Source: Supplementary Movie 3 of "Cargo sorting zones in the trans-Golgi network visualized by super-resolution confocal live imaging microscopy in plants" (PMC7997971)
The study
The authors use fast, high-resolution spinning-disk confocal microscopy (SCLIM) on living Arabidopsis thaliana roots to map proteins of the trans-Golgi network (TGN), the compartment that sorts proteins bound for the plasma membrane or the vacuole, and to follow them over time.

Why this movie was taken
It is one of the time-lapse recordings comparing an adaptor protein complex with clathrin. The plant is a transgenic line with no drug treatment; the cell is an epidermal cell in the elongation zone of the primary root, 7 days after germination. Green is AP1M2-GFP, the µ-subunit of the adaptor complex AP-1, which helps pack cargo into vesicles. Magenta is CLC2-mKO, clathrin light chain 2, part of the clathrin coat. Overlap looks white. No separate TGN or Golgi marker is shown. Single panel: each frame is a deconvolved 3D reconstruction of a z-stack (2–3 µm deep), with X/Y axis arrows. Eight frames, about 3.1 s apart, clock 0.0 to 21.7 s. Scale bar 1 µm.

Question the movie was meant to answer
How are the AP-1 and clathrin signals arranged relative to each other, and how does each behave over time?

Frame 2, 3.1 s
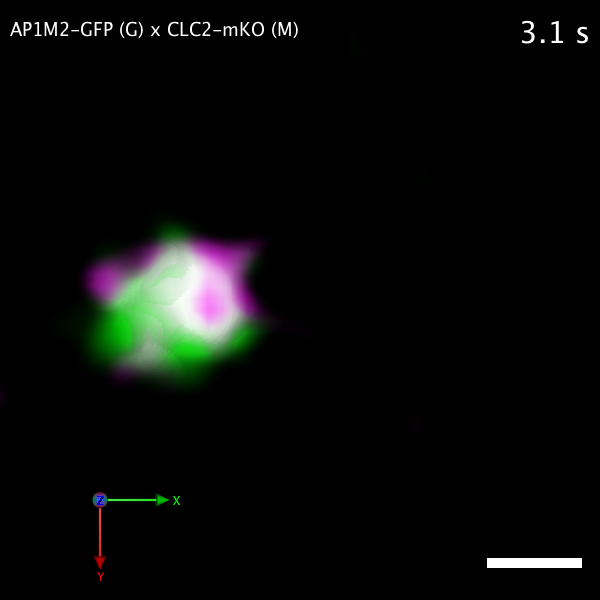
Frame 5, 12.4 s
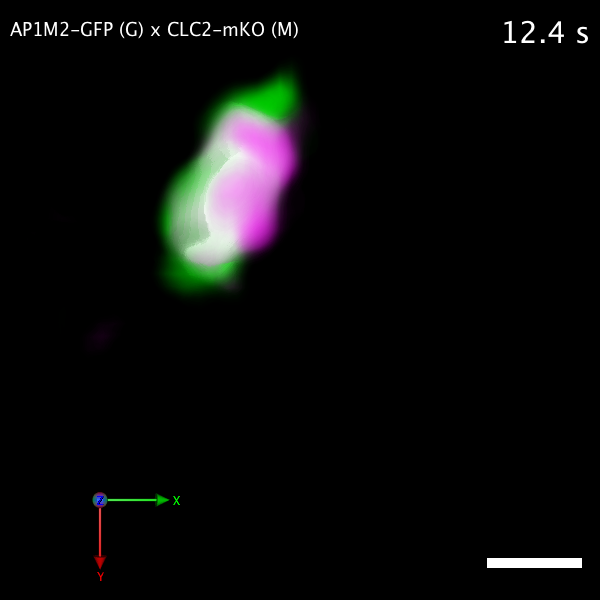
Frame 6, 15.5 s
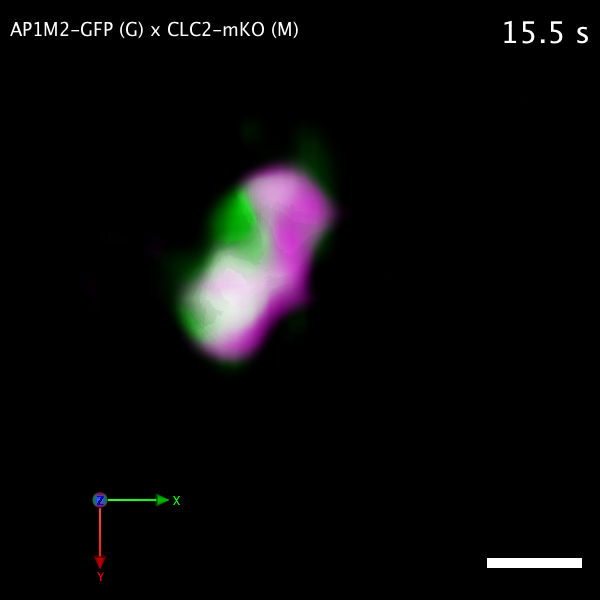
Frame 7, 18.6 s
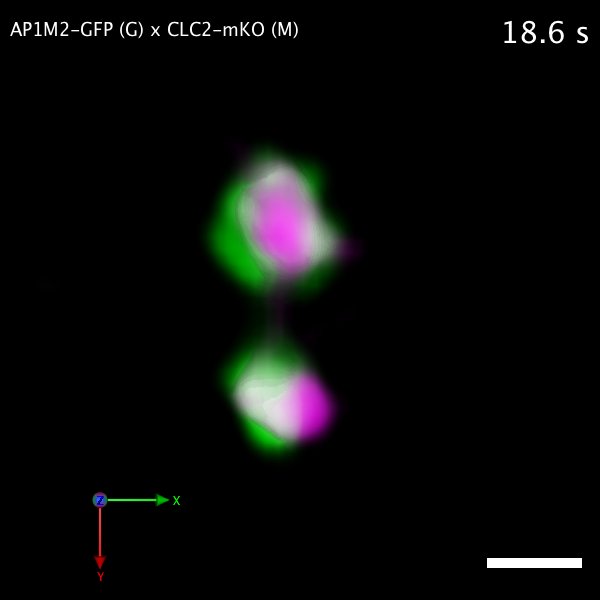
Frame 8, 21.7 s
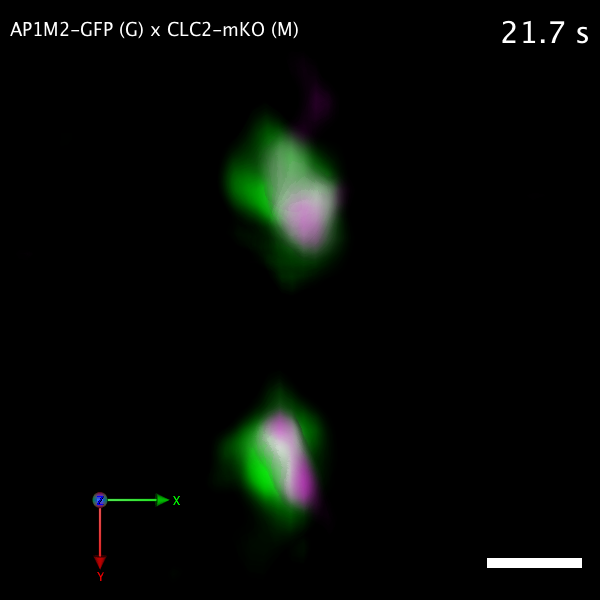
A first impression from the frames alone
An AP-1/clathrin body resolves into two bodies through a thin strand, and both keep adaptor and clathrin. Seen: one waisted body at 15.5 s, two bodies joined by a very faint strand at 18.6 s, and a gap of over 1 µm with no visible strand at 21.7 s. Both products carry AP1M2 and CLC2 and are far larger than a clathrin-coated vesicle. Inference: a TGN may divide with its coat machinery shared between the parts, which differs from the usual view of output by small coated carriers. The strand has little coat, so the link may be uncoated membrane and the break need not be clathrin-driven. Two overlapping TGNs parting remains possible.

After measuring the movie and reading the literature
A clathrin-coated sorting body separates into two
In one event in a living plant root cell, a large body carrying a sorting adaptor and clathrin becomes two bodies that both carry the two proteins, which the authors already show and plot, and the movie cannot tell one compartment dividing from two touching compartments moving apart.

The trans-Golgi network (TGN) in plants sends out cargo with the adaptor AP-1 and clathrin. The first reader saw one body carrying both become two, through a faint strand, and suggested that a TGN may divide with its coat shared out. The deciding test, a membrane marker in the same body, cannot be run on this movie.

What is seen, in one event of one: at 15.5 s there is a single body, 2.35 x 1.25 µm, with a mid-length dip in clathrin but not in AP-1. At 18.6 s there are two bodies of 1.58 and 1.03 µm2, and at 21.7 s two of 1.23 and 0.95 µm2 with a signal-free gap of at least 0.76 µm. Both hold both proteins, split about 58:42 in each channel. The strand is about 20 of 255 over a zero background, but its width is at the resolution limit, its two channels are offset as in the bodies, and specks in other frames are as bright.

What is untested is the cause. For division: the authors call the event signal fission, and one SYP61 membrane-marker body of Movie 6 goes from compact to waisted to two similar bodies. Against it: the body grew by about half between the first two frames, as if a second TGN joined or entered the imaged depth; the larger product matches the frame-1 body in size; and TGN bodies in Movie 2 cluster and shift against each other. Rendered clathrin also roughly halves in the last step, which Fig. 5f does not show. I put division at about 50% and parting of two touching TGNs at about 45%. That the link is uncoated, or the break not clathrin-driven, has no support: only coat proteins were imaged, and both are weakly visible there.

The event is not new. Fig. 5e is this sequence; its legend marks 'coincidental AP1M2-GFP and CLC2-mKO signal fission', and Fig. 5f plots both proteins in the two products. The paper also describes ~500 nm AP-1/clathrin structures leaving the TGN and later fragmentation, and its reviewers raised their size. A later review describes free TGN leaving and rejoining the Golgi. Parts of the TGN separate in four of four other movies, a near-equal split appears in one of four, and none carries this marker pair. What is left is the strand and whether one TGN or two were present at the start; neither can be settled here.

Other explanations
(1) Two adjacent or overlapping TGNs part: about 45%. For: size jump from 1.54 to 2.28 µm2 at frames 1-2, as if a second body joined or entered the imaged depth, and the larger product (1.58 µm2) matches the frame-1 body; products at least as large as median AP-1, CLC2 or SYP61 objects in Movies 2, 4 and 5 (0.6-0.94 µm2; display settings differ); TGN bodies cluster and shift against each other in Movie 2. Against: bridge and smooth elongation, both also compatible with contact or blur; the Movie 6 example, itself not proof of division. 
(2) Rendering or depth clipping makes one body look like two: about 5%. Against: two channels agree, bodies keep moving apart, and Fig. 5e shows the same. 
(3) For the strand alone: deconvolution spill or passing specks rather than a tether, about 50%. For: resolution-limited width, speck-like brightness, channel offset, and a faint speck loop beside it in the Fig. 5e CLC2 panel. Against: continuous in both channels over a zero background. 
(4) Uncoated link, break not clathrin-driven: unsupported. Only coat signals were imaged and both are weakly present; nothing measures coat per membrane.

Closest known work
PMC7997971 (source; passages and Figs 4-6 opened): nearest; the same event from the same movie, called signal fission and plotted. Left over: only the faint strand and the question of one or two TGNs at the start, both unresolved. 
PMC9096111 (opened, passages): review stating that Golgi-independent TGN can dissociate from and reattach to the Golgi, citing Uemura 2014 (not opened); same kind of separation, but no near-equal sharing of AP-1 and clathrin in the passages read. 
PMC13491243 (opened, passages): clathrin in plant post-Golgi secretion; passages found did not describe TGN division. 
PMC8718113 (abstract opening only): V-ATPase V0a1 in Weibel-Palade body fission, animal; related only by theme.

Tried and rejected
Repeated-frame, saturation or display artefact as the cause of the split: rejected. 'Uncoated strand': both coat channels are above zero along it, so it cannot be called uncoated. Size comparison between movies: display gain and filters differ, so only a weak hint; Movie 6 sizes set aside. First measurement script failed and was rewritten. Literature searches found no separate open paper on near-equal plant TGN division; a limited title/abstract search. Not possible here: membrane marker, photoactivation, faster volumes.

